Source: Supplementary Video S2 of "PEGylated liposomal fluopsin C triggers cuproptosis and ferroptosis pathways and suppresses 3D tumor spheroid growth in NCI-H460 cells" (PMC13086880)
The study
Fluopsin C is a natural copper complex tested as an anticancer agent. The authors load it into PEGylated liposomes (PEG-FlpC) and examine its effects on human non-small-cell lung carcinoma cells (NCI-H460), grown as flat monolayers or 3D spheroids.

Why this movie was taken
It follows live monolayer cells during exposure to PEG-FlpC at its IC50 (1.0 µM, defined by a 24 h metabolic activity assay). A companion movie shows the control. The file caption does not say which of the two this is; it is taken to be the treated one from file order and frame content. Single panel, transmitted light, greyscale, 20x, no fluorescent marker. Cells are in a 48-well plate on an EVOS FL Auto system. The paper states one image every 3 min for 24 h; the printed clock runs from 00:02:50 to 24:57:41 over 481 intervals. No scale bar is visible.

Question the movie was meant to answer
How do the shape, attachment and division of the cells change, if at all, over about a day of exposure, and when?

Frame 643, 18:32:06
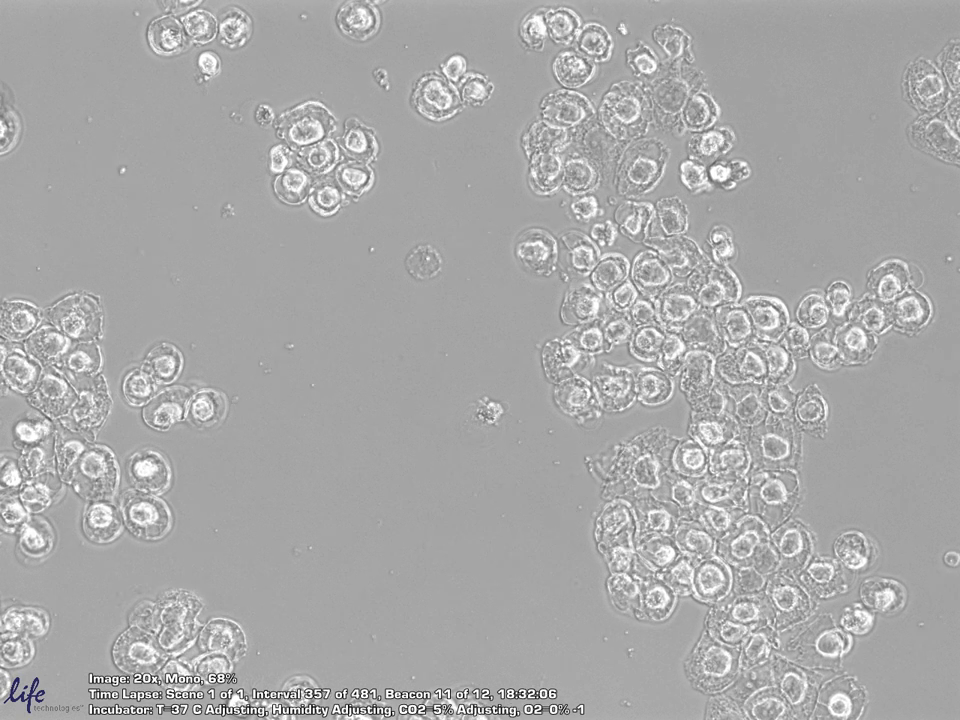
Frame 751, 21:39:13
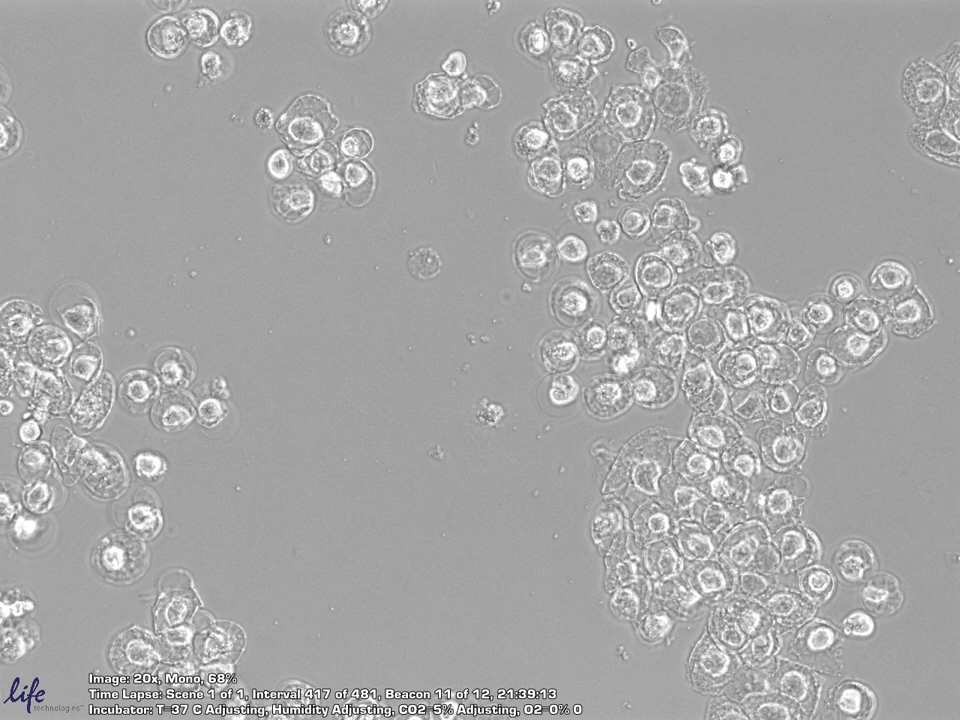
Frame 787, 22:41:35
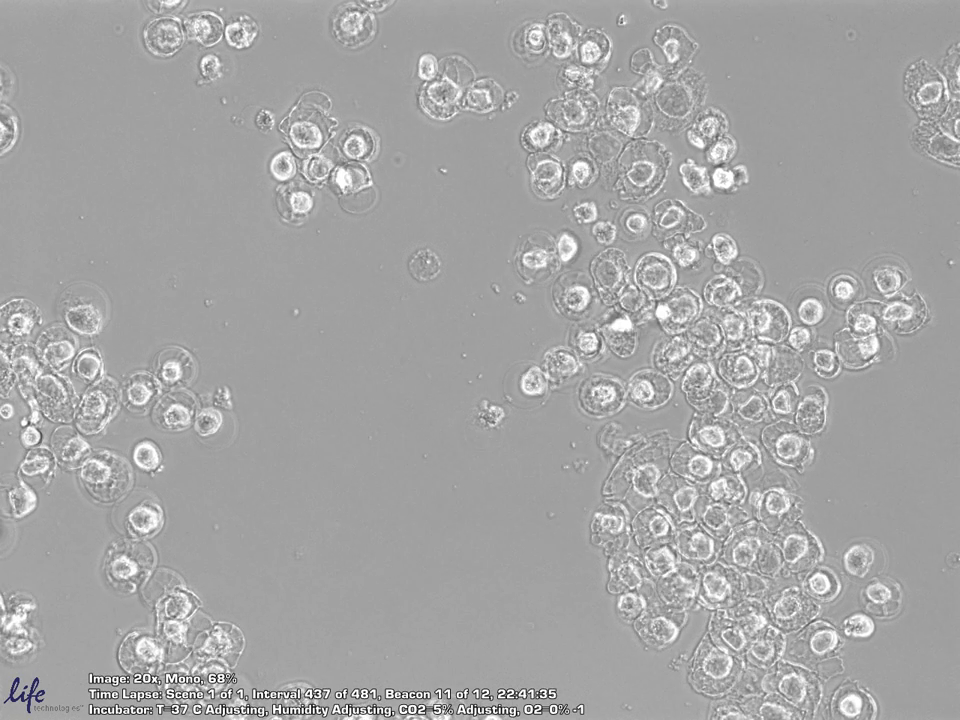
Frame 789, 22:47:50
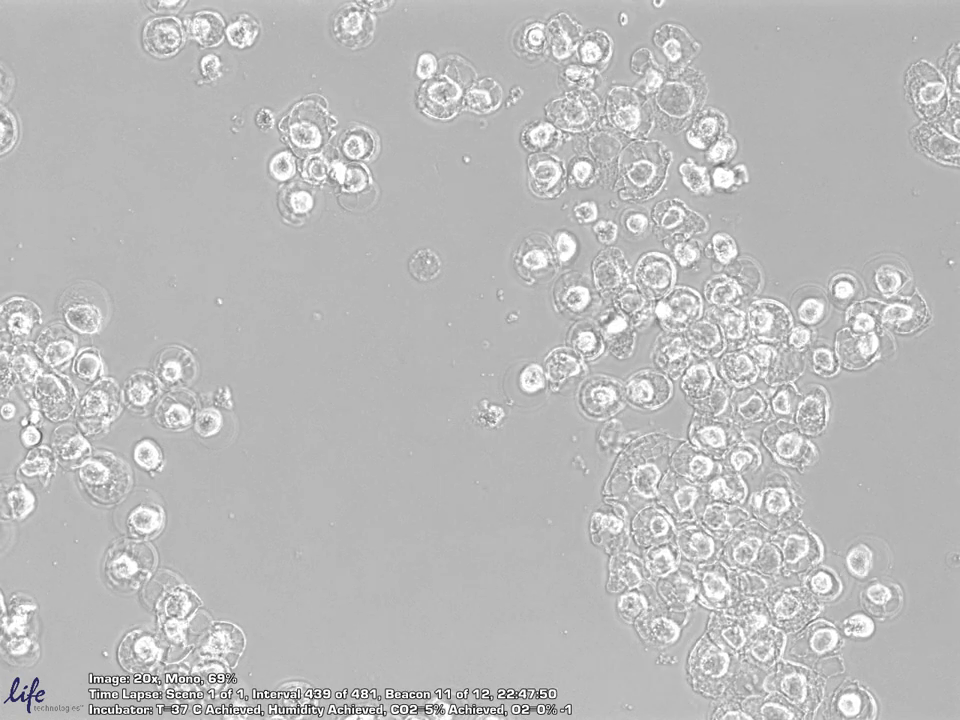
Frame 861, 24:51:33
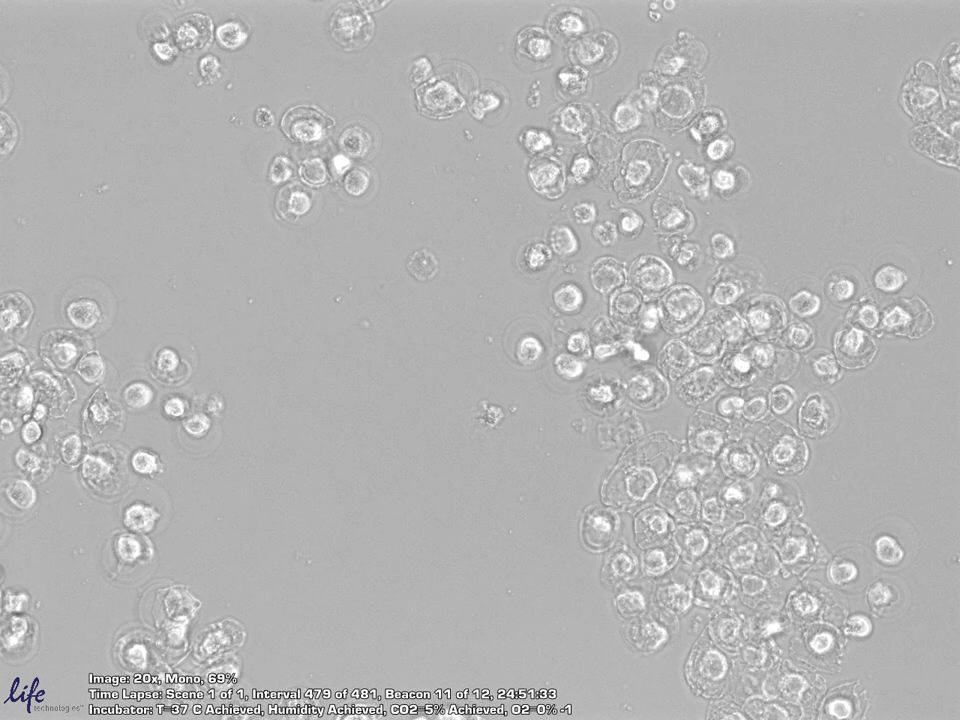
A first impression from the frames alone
Late ballooning: shrunken granular cores inside wide, smooth, pale bubbles that last for hours. The frames show many surviving cells changing from a compact dome to a granular or bright core inside a smooth, faint envelope, sometimes crossed by strands. In the small cluster one bulge shrinks while a neighbour's grows. Classic apoptosis, from other work, gives shrinkage, many short-lived blebs and fragments; one large stable bubble fits oncosis, paraptosis-like vacuolation or a detached, unsupported membrane better. A minority of cells here die by rapid compaction into lobed bodies, so two death routes may coexist in one well. The mechanism is inferred and unlabelled light cannot show rupture.

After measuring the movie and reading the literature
Copper-drug cells form central cores, then balloon
In one well of lung cancer cells given a copper-based drug, all five cells followed closely first showed a granular central core and later raised a large clear bubble; two of the five then collapsed into compact bodies and three were still ballooned or rounded when the movie ended.

What cannot be said comes first. This is one field of one treated well without a dye, so the cause of ballooning, rupture, and the death pathway are untested. The share of cells that balloon was not counted, and there is no second treated movie.

What is seen is clear. In every region the first reader named, granular cores sit inside or beside smooth pale bubbles. The best-resolved bubbles are off-centre, crossed by strands, and change independently of their neighbours. The control frames viewed show dividing, spreading cells and no such bodies.

Five easily visible cells were followed. In 5 of 5 the core was present before the bubble. Where core onset could be dated, in two cells, it lay near 6-8.5 h, while bubbles came at about 19-21 h. Two of the five then collapsed into compact bright bodies; three had not by the end. The described event of one bulge shrinking as its neighbour's grew is real, once.

Several results go against a simple story. The core did not shrink late; in the one cell measured it was 27-28 px wide early and 30-32 px late. Envelope growth is uncertain: hand readings give a modest increase, a circle fit gives none until the last frame. Rings of nearly the same strength surround ordinary control cells (0.0068 against 0.0079); only their centring differs, 2.0 against 5.7 px. Focus softens after frame 789. Finally, at least two cells in the upper island were already compact before any bubble. The reader's idea of two coexisting death routes is therefore not excluded; compaction can follow ballooning, but need not.

Necrotic ballooning remains the best inference, at about 65%. The paper supports it with swelling and rupture in the text, perinuclear mitochondria and PI uptake. Against it, most cells in its annexin/7-AAD plot are unstained at 24 h. Its Figure 1c shows the same cluster with envelopes but labels it 'rounding', and its discussion relies on an absence of blebbing that this movie does not show.

Balloons are already known in ferroptotic macrophages, and a copper ionophore is known to dilate the ER and gather mitochondria. What remains new is a time order in five selected cells: a modest new case of a known kind. Propidium iodide, membrane and ER markers, and caspase inhibition would decide the mechanism.

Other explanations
1. Optical halo: about 10% for the main bubbles, likely for many faint concentric rings in the last 2 h. Against: strands, eccentricity, independent motion.
2. Paraptosis-like ER vacuolation as the source of the clear spaces: about 12%. For: ER dilation in this paper's TEM and raised ERN1; elesclomol-copper does the same in HT-1080; some cells show internal compartments (f771-811). Against: the largest clear spaces lie outside the core, under one outer boundary. Untested without an ER marker.
3. Apoptosis with secondary necrosis: about 13% for the ballooned cells, higher for early compact bodies. For: early compaction in at least 2 cells, compaction after bulging in 2 of 5. Against: hours-long large bubbles; annexin-only cells do not rise in monolayer. No caspase test was seen in what I read.
4. Passive bleb after loss of cortex or adhesion: cannot be told from explanation 1 here, and may be its mechanical step.

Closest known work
Nearest by morphology: PMC10987646 (opened, passages). Ferroptotic macrophages bleb and form larger membrane balloons, 'a characteristic feature of cells undergoing necrotic cell death'; wild-type lose them by 5 h, Ninj1-/- keep them. Same: large balloons. Differs: mouse macrophages, other inducers, dye-tracked.
Nearest by agent: PMC12837948 (opened, passages). Elesclomol-copper in HT-1080: vacuolation, ER dilation, perinuclear mitochondria; TTM rescues, zVAD and ferrostatin do not. Differs: internal vacuoles, no plasma membrane balloons in passages read.
PMC13086880 (source, opened): swelling, rupture and the same cells pictured.
Abstracts only: PMC3513597 (oncosis); PMC12779560, PMC10657445.
Left as new: only the time order in 5 selected cells of one well (core, then bubble; 2 then compact).

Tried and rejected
Enclosed-smooth-area count: went against the reading, higher in the control late on (17,915 px against 6,485 at f865); invalid because flat confluent cells leave smooth holes.
First ring fit: 29 of 31 treated and 2 of 2 control cores passed; not discriminating.
Hand-seeded ring fit: several core masks failed and offsets of 16-26 px there are fit errors; cell A sizes from it do not show steady growth.
Ring score against control round cells: strength does not discriminate, centring does (5.7 against 2.0 px), unpaired and with repeated cells.
Line kymographs: show early clear rim in cell A; cell moves after about f720.
Withdrawn: 'two routes are really successive' as a general statement. No reliable percentage of ballooned cells was obtained.

